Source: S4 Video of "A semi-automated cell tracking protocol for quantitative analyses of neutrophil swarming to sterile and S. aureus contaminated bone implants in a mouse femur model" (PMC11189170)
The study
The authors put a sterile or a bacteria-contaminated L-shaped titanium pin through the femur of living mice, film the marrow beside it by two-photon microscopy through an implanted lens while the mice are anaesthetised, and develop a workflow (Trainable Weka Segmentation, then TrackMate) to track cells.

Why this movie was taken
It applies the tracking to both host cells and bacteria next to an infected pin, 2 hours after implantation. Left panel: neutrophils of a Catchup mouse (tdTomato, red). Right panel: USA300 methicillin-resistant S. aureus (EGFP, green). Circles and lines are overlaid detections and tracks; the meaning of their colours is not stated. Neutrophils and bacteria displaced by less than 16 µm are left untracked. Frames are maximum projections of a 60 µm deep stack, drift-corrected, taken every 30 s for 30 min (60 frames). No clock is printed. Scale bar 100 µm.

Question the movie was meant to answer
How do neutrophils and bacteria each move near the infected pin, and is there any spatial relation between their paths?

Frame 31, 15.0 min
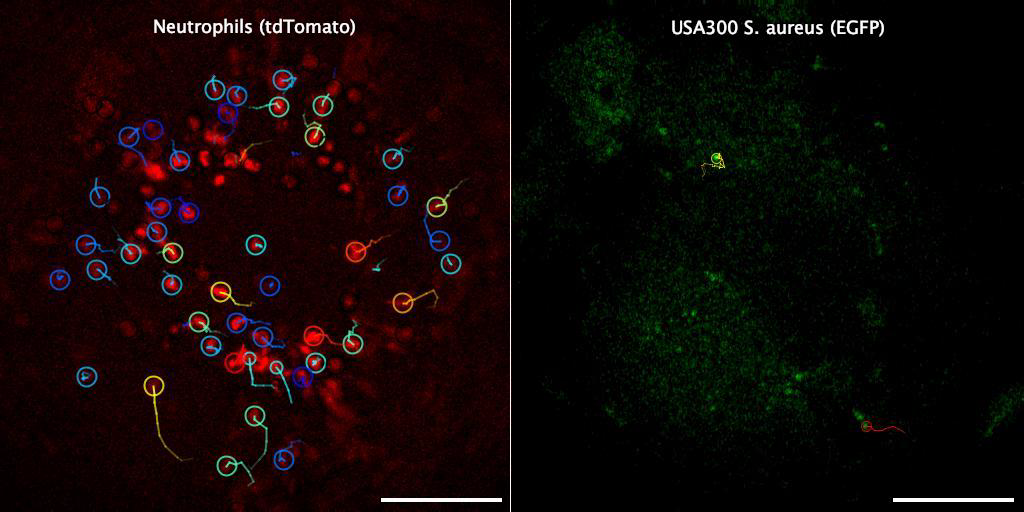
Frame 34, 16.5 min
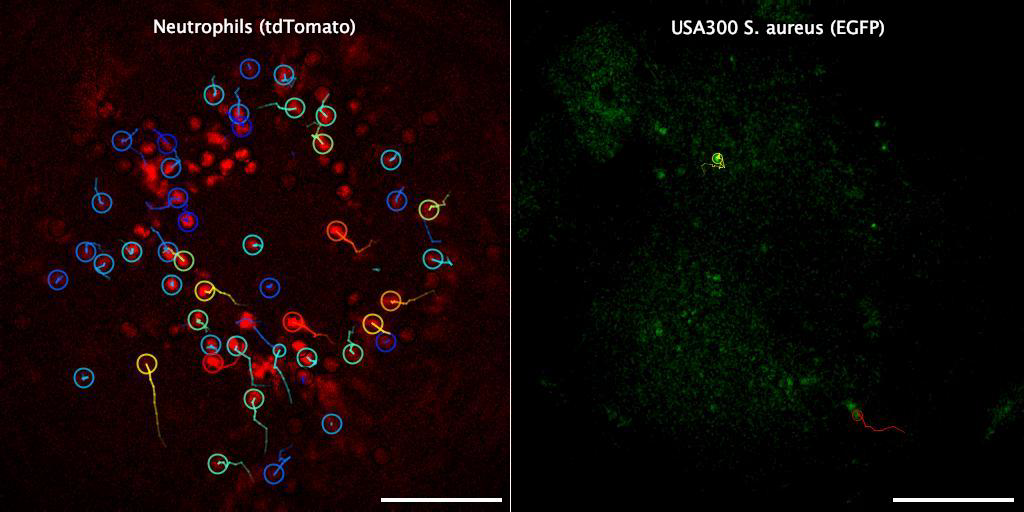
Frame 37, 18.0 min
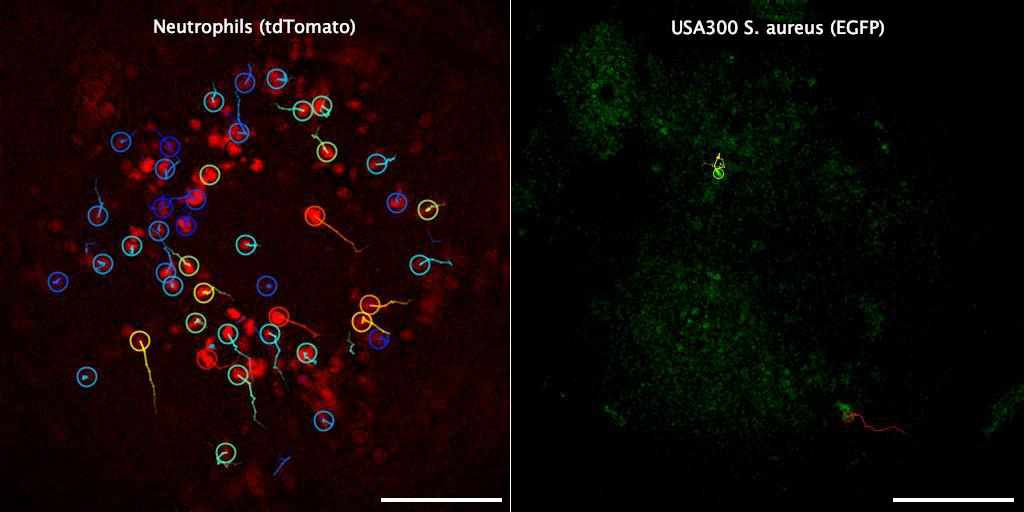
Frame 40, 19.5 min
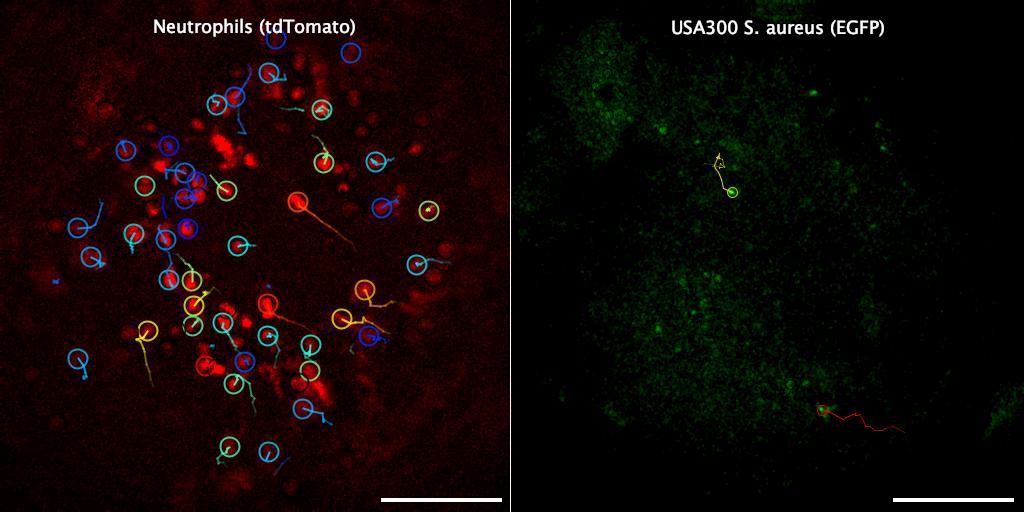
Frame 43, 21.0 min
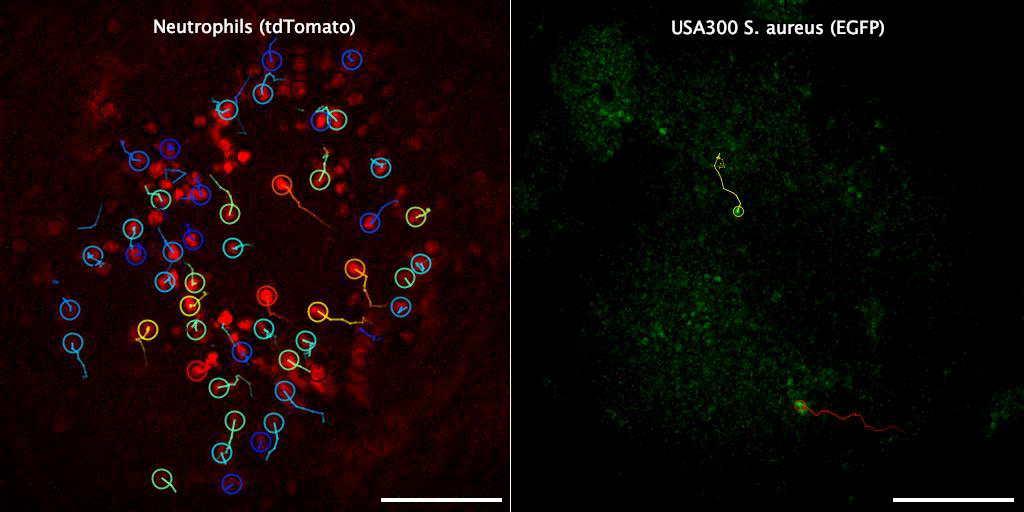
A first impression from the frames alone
A bacteria-associated neutrophil switches from about 16 min of lingering to sustained travel, taking the EGFP spot with it. Seen: the EGFP spot dithers over a neutrophil until about 16.5 min. It then runs inward with a bright neutrophil, sharing departure, a bend after 20.5 min and slowing by 22.5 min, while close neighbours barely shift. Known: S. aureus has no flagella, and it can survive inside neutrophils. Inference: the host cell changed state (end of engulfment, release from a neighbour, or a new cue), or a new host took over at departure. Either would make neutrophils short-range transporters of live bacteria within marrow, which the tracking description does not bring up.

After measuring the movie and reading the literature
Neutrophil lingers, then hauls bacterial spot away
Beside one infected bone pin, one of two tracked S. aureus spots sat on a neutrophil that stayed nearly in place for about 16 minutes and then travelled about 65 µm in 6.5 minutes just behind a neutrophil that is probably, but not certainly, the same one.

Said first: the films are 2D projections, so depth, internalisation, viability and trigger could not be tested, and the sequence is seen in 1 of 2 tracked bacteria in one recording.

S. aureus cannot swim, so a bacterium that crosses tissue in a straight line needs a carrier. I measured the first tracked spot in S5, the same recording without track lines. For 16.5 minutes it jitters: 90 µm of path, 10 µm net. It then runs 65 µm in 6.5 minutes with straightness 0.89 at twice the speed, and pauses near 23 min. Tissue drift is about 4 µm. None of 2,000 shuffles matches the change-point, but 4 of 53 other red tracks pass p <= 0.005 as well, so a sharp change of motion is not unusual here.

The carrier is a neutrophil. The spot lies on red signal well above displaced positions through frames 1-51. During departure and run it stays 1-8.5 µm from one red body and trails its centre by about 4.6 µm. Their steps correlate at 0.83, and at 0.59 after removing mean velocity, which none of 59 other tracks reaches, although the nearest is 0.57. Bleed-through is unlikely.

Whether one cell changed state or a new host took over is less certain. The old host and the spot already move together at frames 33-37, and the crossing cells leave to the lower left, which favours one host, about 65%. Against this, the spot lies between two red bodies at frame 38, and my automatic linker assigned the travelling body to a neighbour. Hand-over stays at about 25%. The second bacterium shows no lingering phase.

The paper shows this pair travelling together in Fig 4A as parallel migration with stable contact. It does not mention the lingering. Fig 4B gives about 11.5 min of contact. Contact is counted between filtered tracks, and the neutrophil's track starts at 18.0 min, 11.5 min before the end. The plotted time therefore probably leaves out the earlier contact with a neutrophil that S5 shows. I did not run the code.

Nearest print: neutrophils carrying a USA300-derived GFP strain through mouse lymph node (PMC4401519). Spore-carrying zebrafish neutrophils also change pace (PMC6746390). What remains is a single timed example in marrow and a caution that contact times from displacement-filtered tracks can be too short.

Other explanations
1. Hand-over to a neighbouring neutrophil around frames 35-38. About 25%. For: the linker result, the two bodies at frame 38, red at the spot falling from a mean of 178 to 87. Against: the spot is already moving with the old host at frames 34-37, step correlation 0.92 over 33-38.
2. Chance overlap at different depths in the projection. About 4%. Against: step correlation and 0 of 64 displaced positions.
3. Spot is not a bacterium. Bleed-through about 1%: other red cells at 180-256 have median green 20, against 70-166 for the spot. Spot green and red do covary (r = 0.56), which shared focus changes or some bleed-through would give. Autofluorescent granule or EGFP debris carried by the cell, about 5%: not excluded.
4. Drift, splice or overlay artefact. Below 1%.
Separate question, cause of the switch: ordinary stop-and-go crawling is at least as likely as a cargo-driven change. Sharp changes of motion occur in 4 of 53 other tracks. In the linger-then-travel screen 4 of 53 tracks pass, but one is a mixed track (neighbour joined to carrier) and one looks mis-tracked, so about 2 of 53 are usable, neither with evident green cargo.

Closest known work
Nearest: PMC4401519 (opened). Two-photon imaging of mouse lymph node with LAC-GFP, a USA300 derivative: many recruited neutrophils carried GFP+ bacteria while migrating and swarming. Same: neutrophils moving S. aureus through living tissue. Left as new: marrow beside an implant, and the timed linger-then-travel sequence, in one example.
PMC11189170 (source, passages read): same pair, joint travel and contact time; lingering and switch absent.
PMC6746390 (opened): zebrafish neutrophils move more slowly after taking up fungal spores, slow to hand a spore to a macrophage and speed up on departing. Same: change of pace linked to cargo. Differs: fungus, and the donor leaves without its cargo.
PMC8435793 (opened): phagocyte speed and straightness near planktonic or biofilm S. aureus in mouse ear; no single-carrier switch in passages read.
PMC6628357, PMC8242348 (openings only): reviews of the neutrophil 'Trojan horse' idea.

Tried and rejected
Drift as the source of the run: about 4 µm against 65 µm. Bleed-through: tested on other equally red cells. Chance overlap: displaced positions and 59 other tracks. Overlay-circle positions were not used for measurement, as they sat up to 8 px off the EGFP peak early on. Spot peaks after frame 51 dropped, since they jump between objects. The automatic red tracking swaps cells in the cluster and picks up S5 box edges, so base rates are rough. The claim that the switch is exceptional was dropped after 4 of 53 other tracks passed the same change-point threshold.

